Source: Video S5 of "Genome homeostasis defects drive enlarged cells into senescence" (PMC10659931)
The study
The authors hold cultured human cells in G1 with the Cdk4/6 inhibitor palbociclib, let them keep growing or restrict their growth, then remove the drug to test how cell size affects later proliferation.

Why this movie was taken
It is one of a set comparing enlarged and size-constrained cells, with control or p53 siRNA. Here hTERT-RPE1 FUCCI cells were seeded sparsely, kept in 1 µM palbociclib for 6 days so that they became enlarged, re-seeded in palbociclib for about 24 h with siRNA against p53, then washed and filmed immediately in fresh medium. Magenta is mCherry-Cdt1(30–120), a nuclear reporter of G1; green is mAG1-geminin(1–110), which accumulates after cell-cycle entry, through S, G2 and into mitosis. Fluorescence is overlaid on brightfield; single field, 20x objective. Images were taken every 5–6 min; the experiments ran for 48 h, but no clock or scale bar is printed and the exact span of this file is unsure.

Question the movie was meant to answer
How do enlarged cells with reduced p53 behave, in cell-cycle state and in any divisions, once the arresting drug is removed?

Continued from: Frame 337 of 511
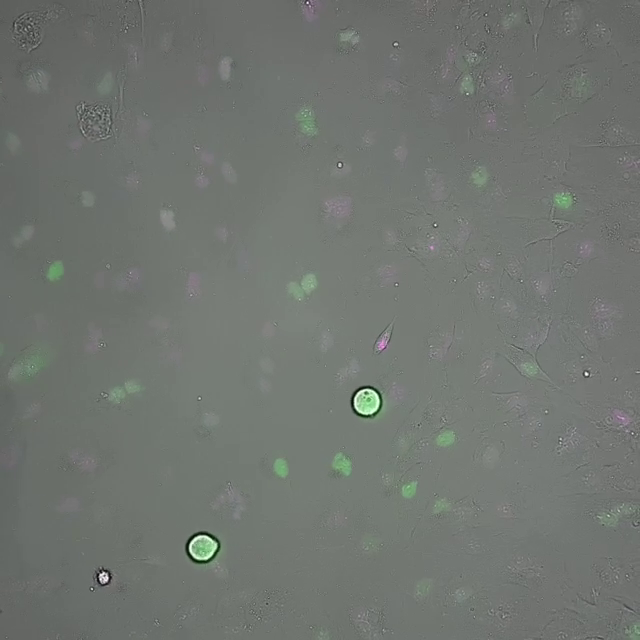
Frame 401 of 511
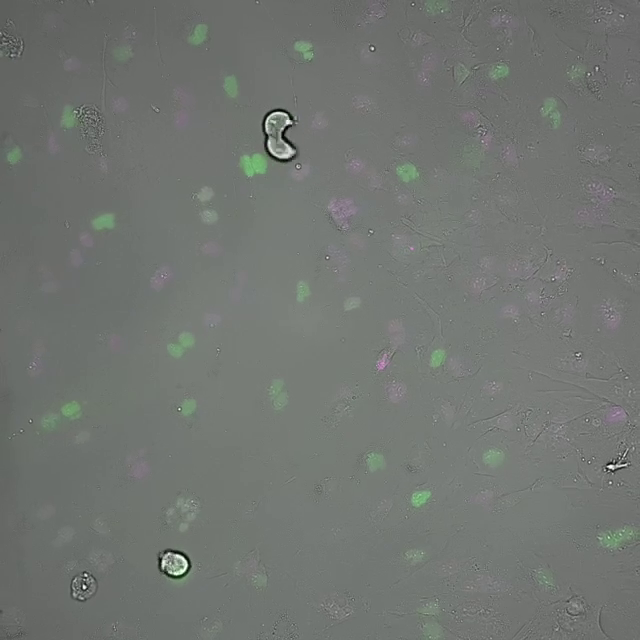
Probable second-cycle entry is broadening, and cells with abnormal nuclei mostly manage to divide. Over about 5–6 hours, many faint or double-marked nuclei became geminin-rich. One cluster of many small nuclei has paled from Cdt1 toward both markers together, fitting a multinucleate product of a faulty mitosis starting S phase, probably eased by low p53.

At least five cells cleaved. The left-edge entrant split about 35–40 minutes after emptying, and the lobed nucleus below the central sphere emptied into a cell that split after about 40–50 minutes, its halves respreading one after the other. A bilobed upper-central nucleus did worse: it emptied into one broad cytoplasm that drew in with a thin line across its middle, probably aligned chromosomes, yet stayed undivided for more than 3 hours before cleaving unevenly now. A geminin-dim cell at upper right pinched into two bubbling bodies, one of which remained round and later shrank, probably dying.

The central sphere, held at least 11 hours, became angular, flattened and lost geminin within 1–2 hours without a furrow. That favours slippage over failed proteolysis, though its fading, granular remains suggest subsequent death. The lower-left sphere turned angular but remains contracted, with weaker geminin. The spindle-shaped cell stays Cdt1-positive.

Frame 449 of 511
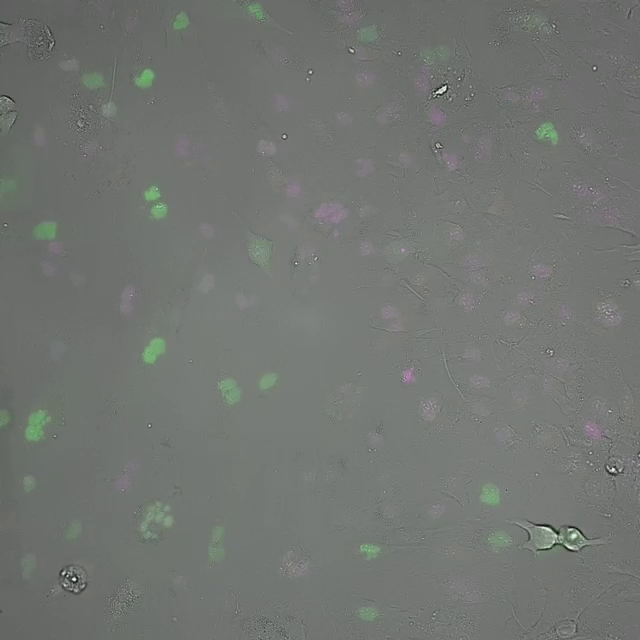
These enlarged, p53-depleted cells are still entering mitosis, and most that do so now complete it. Over about 4–5 hours, the bright pair beside the uneven cleaver emptied together into one teardrop, showed a straight line across its middle, probably a metaphase plate, and cleaved in two about an hour after emptying. Two lower-central cells dispersed geminin and each split within about 40–60 minutes. The lower-right cell with the speckled geminin signal contracted, its central line parted into two parallel lines, as expected of separating chromosomes, and it now forms two bodies joined by a bridge, about 1.5 hours after geminin release. A cell beside the formerly spindle-shaped one rounded and then shrank, with no clear pair of daughters. Another lobed nucleus has recently emptied near the centre.

The lower-left sphere finally flattened to a granular patch within about 45 minutes, after more than 20 hours, losing geminin without dividing; slippage followed by death is likely.

Abnormal nuclei continue to cycle. In the lower-left multinucleate cell, the many small nuclei gained geminin together, supporting S-phase entry under one shared cytoplasm, whereas the upper-central cluster remains Cdt1-positive. The bright Cdt1-positive cell, formerly spindle-shaped, also stays in G1.

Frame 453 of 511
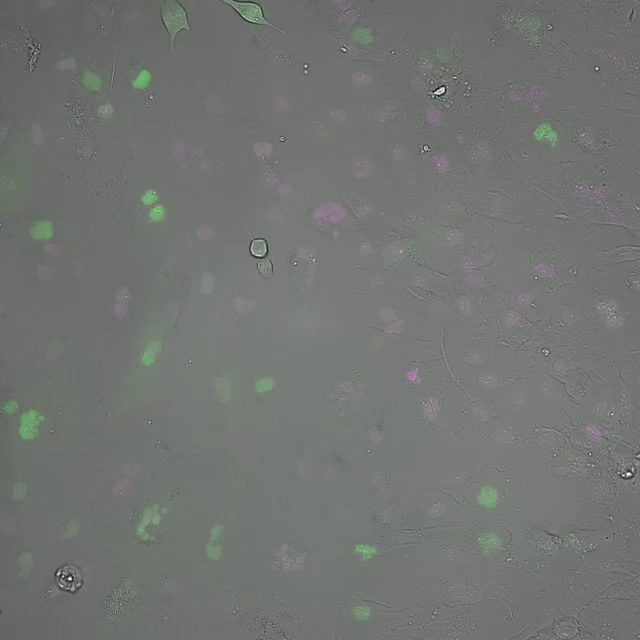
Abnormal nuclear shape does not rule out a rapid mitosis in these enlarged, p53-depleted cells. The central cell whose lobed nucleus had recently emptied contracted to a lemon shape, then split within one image into a compact body and a smaller, flatter one, about 40–50 minutes after its geminin dispersed. Its geminin is mostly gone, fitting prompt checkpoint satisfaction and APC/C activation, though the split may be unequal and says nothing about chromosome segregation. The bridged lower-right pair flattened within one or two images and lost geminin, supporting mitotic exit as two daughters; whether the bridge was cut is unclear.

Entry continues. Two cells at the top released geminin and drew in within about 15 minutes. In the left-central bilobed nucleus, one lobe is emptying into the cytoplasm while the other still holds geminin, so envelope breakdown is probably slightly staggered even under shared cyclin B-Cdk1. A neighbouring irregular nucleus also abruptly emptied. The lower-left multinucleate cell stays geminin-positive.

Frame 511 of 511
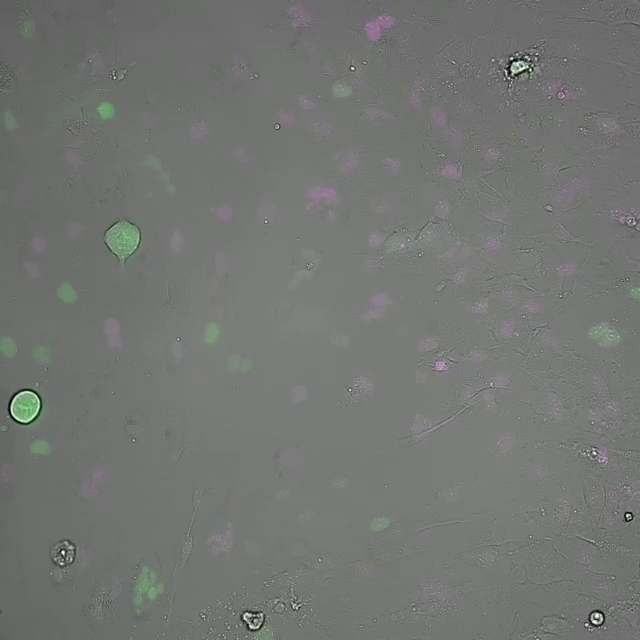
At the end of the recording, enlarged, p53-depleted cells are still entering mitosis, and most that can be followed divide. Over roughly 5–6 hours, at least ten cells cleaved. The cell with the left-central bilobed nucleus split within about an hour of emptying its geminin, and its neighbour 65–80 minutes after. Both cells at the top, several along the bottom, and the upper-right cell with the lobed nucleus also split, the last after about 65–85 minutes. Lobed or double nuclei therefore do not prevent a two-way cleavage, though they may slow it.

The far-left lobed nucleus is the exception. It brightened, then emptied, and its cell is now spherical, geminin-rich and undivided after about 2.5 hours, suggesting checkpoint delay. A branched line inside, unlike the straight lines in cells that divided, could be chromosomes on a multipolar spindle; in other work, p53 loss makes multipolar mitosis more common in tetraploid cells (PMC3208627). The bright left-central pair emptied together into one kite-shaped cell, fitting binucleate entry. Two cells, at upper right and bottom, blebbed and collapsed into debris, probably by apoptosis, so low p53 does not prevent death.

The lower-left multinucleate cell stays geminin-positive and has not reached mitosis; the upper-central cluster and formerly spindle-shaped cell remain in G1.

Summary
Palbociclib blocks Cdk4/6, so these RPE1 cells kept growing while held in G1. Its removal should let Rb be phosphorylated and E2F start S phase. FUCCI reports the consequences: APC/C-Cdh1 shuts off and geminin accumulates, then Cdt1 is degraded.

Nearly all nuclei began Cdt1-positive. Many carried both markers by about 5–6 hours, and most were geminin-dominant by 11–12 hours. A forerunner spilled geminin into the cytoplasm at about 8–10 hours, marking probable nuclear envelope breakdown, and divided an hour later; the main mitotic wave ran from about 11–14 hours until roughly 20 hours. Many cells cleaved in two. Others flattened without a visible furrow, stayed round for hours or collapsed.

By 23–27 hours faint Cdt1-positive nuclei dominated, many in tight pairs. From about 28–34 hours, geminin rose again in several nuclei, including paired and lobed ones, probably a second cycle mixed with late starters. Most of these later mitoses that can be followed ended in cleavage. At 42–51 hours, mitoses, deaths, multinucleate cells and G1 nuclei coexisted.

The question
Partly answered. After release, most enlarged cells with reduced p53 left G1 (frames 1, 65 and 127) and many reached mitosis (137–209), so size alone did not keep them out of the cycle. Division usually worked, even from paired or lobed nuclei (257, 328, 353, 423, 463, 475), but not reliably: about a dozen exits show no furrow (156–159, 175–177, 190–193, 197–208, 230–234, 346–357, 416–422), probably slippage or failed cytokinesis.

A companion movie whose nuclei start equally large, probably the control-siRNA one, went more slowly: by frame 120 most of its nuclei were still Cdt1-positive (about 60, against 31 with geminin), whereas here about 54 held geminin and 22 Cdt1. That fits p53 holding overgrown cells in G1. In other work on RPE1 FUCCI cells, p53 loss likewise let all cells reach mitosis after long palbociclib arrest, but their replication had been damaged by the arrest (PMC8922273), so under-replicated DNA could explain the faulty mitoses as well as size could.

Failure rates remain unknown because flat borders are hard to see, lineages were not tracked and chromosomes are unlabelled. Knockdown is not shown either, and failed exits were not compared between movies.

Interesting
1. One cell stayed rounded and geminin-rich for about 22–26 hours, then flattened without dividing (frames 154–422). The spindle checkpoint may have restrained APC/C, but a dying cell could look similar. The duration is clear; the cause is uncertain. Label chromosomes and cyclin B1, then add an Mps1 inhibitor: prompt exit would support the checkpoint.

2. In the lower-left multinucleate cell, many small nuclei gained geminin together, while the upper-central cluster stayed Cdt1-positive (449–511). Shared cytoplasm probably synchronises the nuclei, with something else, such as remaining p53 or p21, setting whether they enter. I am fairly confident of the difference, less so that each cluster is one cell. Use a membrane label, EdU and p21 staining.

3. Late mitotic cells often show a straight line that precedes a clean two-way split (416–423, 440–448), whereas one cell from a lobed nucleus shows a branched line and stays undivided (490–511). The lines are probably chromosome plates, and the branched one a multipolar spindle. I am confident of the shapes only. Film H2B and tubulin labels, and count centrosomes in paired and lobed nuclei.

